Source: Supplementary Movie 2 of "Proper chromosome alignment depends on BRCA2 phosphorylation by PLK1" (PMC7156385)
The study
The authors take human DLD1 colorectal adenocarcinoma cells lacking functional BRCA2, add back full-length EGFP-MBP-tagged BRCA2, either wild type (WT) or with a variant found in breast cancer patients (S206C or T207A), and compare how the cells go through mitosis.

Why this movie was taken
It is one of three representative videos, listed as WT, S206C and T207A. By that order this should be S206C, but no genotype is printed in the frames, so this is not certain. Cells were synchronised by double thymidine block, released for 4 h, then filmed live with a 40x oil objective. Single grey transmitted-light panel (the paper says phase contrast); no fluorescent marker is shown. One frame every 5 min; the printed clock (h:min) runs from -00:05 to 00:55, with zero expected to be nuclear envelope breakdown, as in the related figure. Scale bar 10 µm.

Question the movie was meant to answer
How does a cell of this line pass through mitosis, and how long does it take?

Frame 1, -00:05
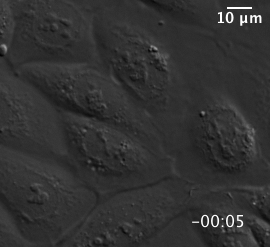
These are DLD1 colorectal cancer cells growing as a flat, adherent sheet, and one of them is about to divide. Normally CDK1-cyclin B and PLK1 drive chromosome condensation, nuclear envelope breakdown and spindle assembly. Kinetochores must then capture microtubules and align the chromosomes before the spindle checkpoint lets the APC/C trigger anaphase. BRCA2 is best known for homologous recombination, but PLK1 also phosphorylates it. S206 and T207 are neighbouring residues, so the variants test whether the BRCA2-PLK1 relationship matters for alignment and timing. This cell is probably S206C, though no genotype is printed, and a single cell cannot establish a variant's effect.

The cell at the right is in late prophase. Its large oval nucleus is filled with coarse, winding ridges, consistent with condensing chromosomes, and no distinct nucleolus stands out. The nuclear border can still be followed, with granular cytoplasm, probably organelles, crowded outside it, so the envelope seems largely intact, as the clock implies. The cell has probably begun to round, as its centre stands in stronger relief than most neighbours. Several of those remain spread and polygonal, with smooth nuclei containing prominent nucleoli, as in interphase. Transmitted light shows neither BRCA2 nor spindle microtubules, so their behaviour must be inferred from chromosomes and cell shape.

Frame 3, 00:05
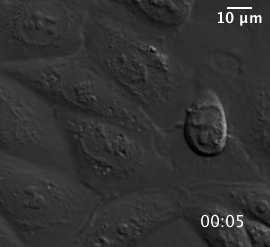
The cell is at the end of prophase or just entering prometaphase, and its body rounds up sharply. At 00:00 the nucleus had a traceable oval outline and a distinct round body inside, perhaps a nucleolar remnant, which qualifies the earlier remark that no nucleolus stood out. At 00:05 the coarse ridges have smoothed in the upper part of this region, but an arc still bounds it and the round body is still there, fainter, below an irregular band. Complete mixing of nucleus and cytoplasm therefore has not been shown; the envelope may be only just opening, with remnants or crowded endomembranes keeping the outline. The band could be chromosomes or simply the border between smooth and textured nuclear regions, and it is not a metaphase plate.

Most of the rounding falls in the last five minutes: the body becomes steep and compact, about 17 by 28 µm. The rounding is not yet complete at the base, as faint margins run out from the body, probably the edges of its own flat lamella. In other cells, CDK1 disassembles lamins and pores, while Ect2-RhoA-myosin contractility and osmotic pressure drive rounding, giving the spindle room to capture chromosomes. Neighbours stay flat, so this is cell-autonomous. Nothing here yet distinguishes the BRCA2 variant.

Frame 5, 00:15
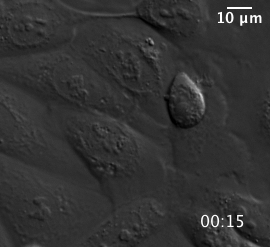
The cell is now probably in prometaphase, its body bulging up while its base stays spread. The round body and irregular band of 00:05 are gone by 00:10, consistent with nuclear breakdown. A smooth central zone still lies inside granular cytoplasm at 00:10; in other cells the spindle sits in such a zone, with endomembranes packed outside it (PMC9066052). By 00:15 that border is less distinct and granules cover most of the body, either because organelles mix around the spindle or because the rising cell brings cytoplasm into focus above the chromosomes. No metaphase plate or anaphase separation can be made out.

The body shortens from about 28 to 22 µm by 00:10 and stays pointed at one end. Around it lies a thin, nearly featureless sheet with its own margins, about 34 µm wide at 00:10 and 29 µm at 00:15 beside the body. It contains no nucleus, so it is probably this cell's interphase lamella, beginning to withdraw after the body has rounded. The body also shifts about 12 µm toward its neighbours on that side, which move far less; uneven release of adhesions could let the contractile cortex pull it toward remaining anchors. Fifteen minutes without a visible plate is not by itself evidence of delay.

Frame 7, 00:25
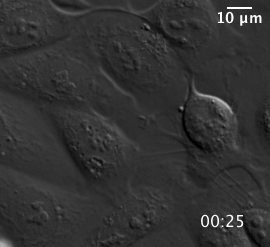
The cell is still before anaphase, and it is now pulling in the flat lamella on which its rounded body has been sitting. At 00:20 the two margins of that sheet sweep inward, its width beside the body falling from about 29 to about 19 µm, and the body is drawn into an angular shape where the sheet meets it. Fine straight fibres lie outside the withdrawing margin, as expected when the cortex contracts while some integrin adhesions hold. By 00:25 the body is compact and about 21 µm wide instead of 16, which fits lamellar cytoplasm flowing into it, while a shrinking sheet remains at its base and one long tether still pulls a point from its surface.

The body has moved about 12 µm back toward the open side, in the direction of the retracting sheet and away from the neighbours it approached earlier. Those neighbours also shift and withdraw edges, so forces between cells may contribute.

Inside, coarse material crosses the middle beside a smoother zone, probably chromosomes gathering, but not a clear plate. An arc bounded the central region again at 00:20, so its weakening at 00:15 may have been a focus effect. With no separation at 25 minutes, the checkpoint is probably still unsatisfied; one cell cannot show whether this is a delay.

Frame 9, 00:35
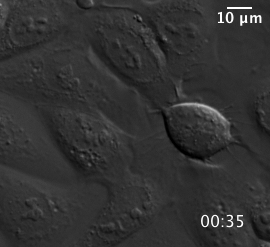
The mitotic cell draws in the last of its lamella, and it is still undivided at 35 minutes. By 00:30 the sheet's curved margin has retracted roughly 10 µm toward the body, leaving two legs that continue as fibres. By 00:35 almost all of the sheet has been taken up into the body and short retraction fibres ring the margin. The long tether also appears to have parted from the rounded surface, leaving a stub beside the adjacent cell, so it may have been a cell-cell attachment.

The body has become lemon-shaped, lengthening from about 23 to 30 µm between anchored corners. Recovered lamella and pull from those anchors could explain this. Anaphase elongation is an alternative, but no furrow or paired chromosome masses are visible. A coarse band at 00:30 gives way to scattered granules, so neither alignment nor checkpoint release can be timed. In other cells the spindle turns toward the cortex where the edge retracted and retraction fibres attach (PMC4910015); whether it does here is unknown.

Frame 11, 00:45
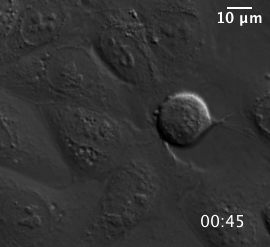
The cell finally becomes almost round, yet it still shows no division at 45 minutes. At 00:40 the outer corner has already rounded off, leaving only a thin fibre, while the corner next to the neighbours stays pointed, and the body is about 27 µm long. By 00:45 it is about 21 µm across. It shortens because the outer side is drawn in by about 6 µm, while the side next to the neighbours stays roughly in place and bulges round past its former corner, with small bumps left there, perhaps blebs, fibre remnants or surface debris. The outer side is pulled to a point again by a branched tether that still holds. This reversal makes anaphase elongation an unlikely explanation for the earlier lengthening; tension between anchored corners fits better, with cortical tension and internal pressure restoring the round shape as anchors give way unevenly. Below the cell, a curved margin facing the vacated ground probably belongs to the flat neighbour.

Inside, coarse ridges gather centrally within a faint arc. They may be congressed chromosomes, but organelles could look similar, so metaphase remains unproven. Without separated chromosome masses or a furrow, the cell is in late metaphase or no further than early anaphase. This long, uneven rounding alone cannot be assigned to BRCA2.

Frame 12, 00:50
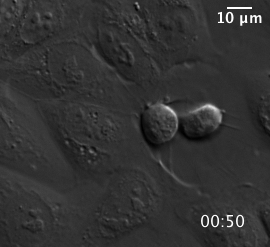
The cell has cleaved within this one five-minute interval. The nearly round 21 µm body is now two rounded daughters of similar size, spanning about 33 µm and separated by a deep, nearly closed furrow. In other cells, satisfying the checkpoint lets APC/C destroy securin and cyclin B, separating the chromatids, while the central spindle, with PLK1 at its midzone, recruits Ect2 and directs RhoA and a myosin ring to the equator (PMC2680336). Such an advanced furrow means the checkpoint was probably satisfied by about 00:45. Anaphase began near 00:45, either just after it or a few minutes before; the separating chromosomes were not captured and their segregation cannot be judged.

The daughters lie within about 10 degrees of the line toward the outer tether of 00:45, and fibres still hold the outer one's far end, consistent with adhesions guiding the spindle but not proof of it. Thin fibres also run from the inner daughter to the curved margin of the neighbour below, so it is probably still attached to that side. An intercellular bridge probably remains, since abscission usually comes much later. One cell's timing does not reveal a BRCA2 effect.

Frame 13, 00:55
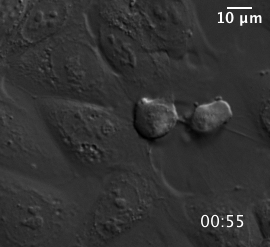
The daughters are now pulling apart while still joined by an intercellular bridge, so cytokinesis has passed furrowing but not abscission. A gap of about 6 µm has opened, crossed by a thin strand, and the pair spans about 39 µm instead of 33. This supports the bridge I inferred at 00:50. In other cells, compacted central-spindle microtubules form a midbody there, where PLK1 helps organise cytokinesis and ESCRT-III cuts later. No bulky mass sits in the strand, but fine DNA bridges would be invisible.

The inner daughter has widened from about 15 to 17 µm and shows a thin, ruffled margin, probably early respreading as CDK1 activity falls and adhesions re-form; in other cells daughters respread along their mother's retraction fibres (PMC7614879). Small knobs on the outer daughter may be blebs from residual cortical tension, or debris like the bead that has ridden on this cell from the start. Traction from both cells probably stretches the bridge. Re-formed nuclei cannot be identified.

This cell therefore took roughly 40-50 minutes from clock zero to anaphase: it cleaved between 00:45 and 00:50, and anaphase began then or a few minutes earlier. Without population and wild-type comparisons, that cannot be called a delay due to BRCA2.

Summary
One DLD1 cell went from late prophase to two connected daughters in about an hour. At -00:05 coarse ridges, probably condensing chromosomes, filled a still-bounded nucleus. A nuclear outline and a round inner body could still be made out at 00:05; the round body was gone by 00:10. This is consistent with CDK1-driven envelope breakdown between about 00:00 and 00:10. Chromosome capture and alignment probably occupied most of the next 35-40 minutes, but no convincing metaphase plate appeared.

Rounding came in two steps. The body bulged up by 00:05-00:10 while the cell's flat lamella stayed spread beneath it; the lamella then withdrew between about 00:10 and 00:35, leaving retraction fibres. The body enlarged as it took up the sheet, was lemon-shaped between two anchored corners at 00:35, and became nearly circular by 00:45. A contractile cortex pulling against adhesions that let go at different times would explain this. Two daughters were present by 00:50, implying that the spindle checkpoint had been satisfied and a contractile ring had closed most of the way. By 00:55 they had moved apart on a thin intercellular bridge, and the inner one was probably starting to respread. Abscission was not seen.

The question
The movie answers this partly. The cell rounds, divides in two and keeps a bridge; the frames at -00:05, 00:05, 00:45, 00:50 and 00:55 show this. It cleaved between 00:45 and 00:50, so anaphase began about 40-50 minutes after clock zero; its onset is inferred, and zero is the authors' alignment. Plate formation, alignment and segregation errors cannot be judged here.

The companion movies give context. In the first, listed as WT, a sharp plate is visible by 00:05 and the cell cleaves between 00:20 and 00:25. In the third, listed as T207A, cleavage appears between 00:55 and 01:00. This cell thus took about twice as long as the first from zero to cleavage. However, the first cell shows no clear nuclear outline even at -00:05, so the zeros may not match, and these are single, chosen cells. Such transmitted-light imaging can show a plate, so its absence here means either poor alignment or a plate lying at an unfavourable angle or focus. Slowness due to BRCA2 would need many cells.

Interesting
First, the lamella withdrew late, well after the body had rounded, and full rounding came only just before division; the first companion cell was nearly round by 00:05. Persistent adhesions might hinder spindle assembly, or a long prometaphase might simply leave more time for tugging. The shape change is clear, its link to timing a guess. Imaging chromatin and paxillin together, with Rap1 activation to hold adhesions or confinement to flatten cells, would test it.

Second, the daughters separated roughly 30 degrees from the long axis between the anchored corners at 00:35, but within about 10 degrees of the line to the tether still held at 00:45. Retraction fibres may have oriented the spindle, as in other cells (PMC4910015). Confidence is low from one division. Laser-cutting fibres or using micropatterns, with labelled tubulin, would test it.

Third, at 00:55 the daughters differ: the inner one looks larger with a ruffled margin, the outer one smaller and knobbly. Neighbour contact could hasten respreading, or volume could be unequal; projected area cannot separate these, so confidence is low. Volume imaging and longer filming of isolated versus contacted daughters would help.

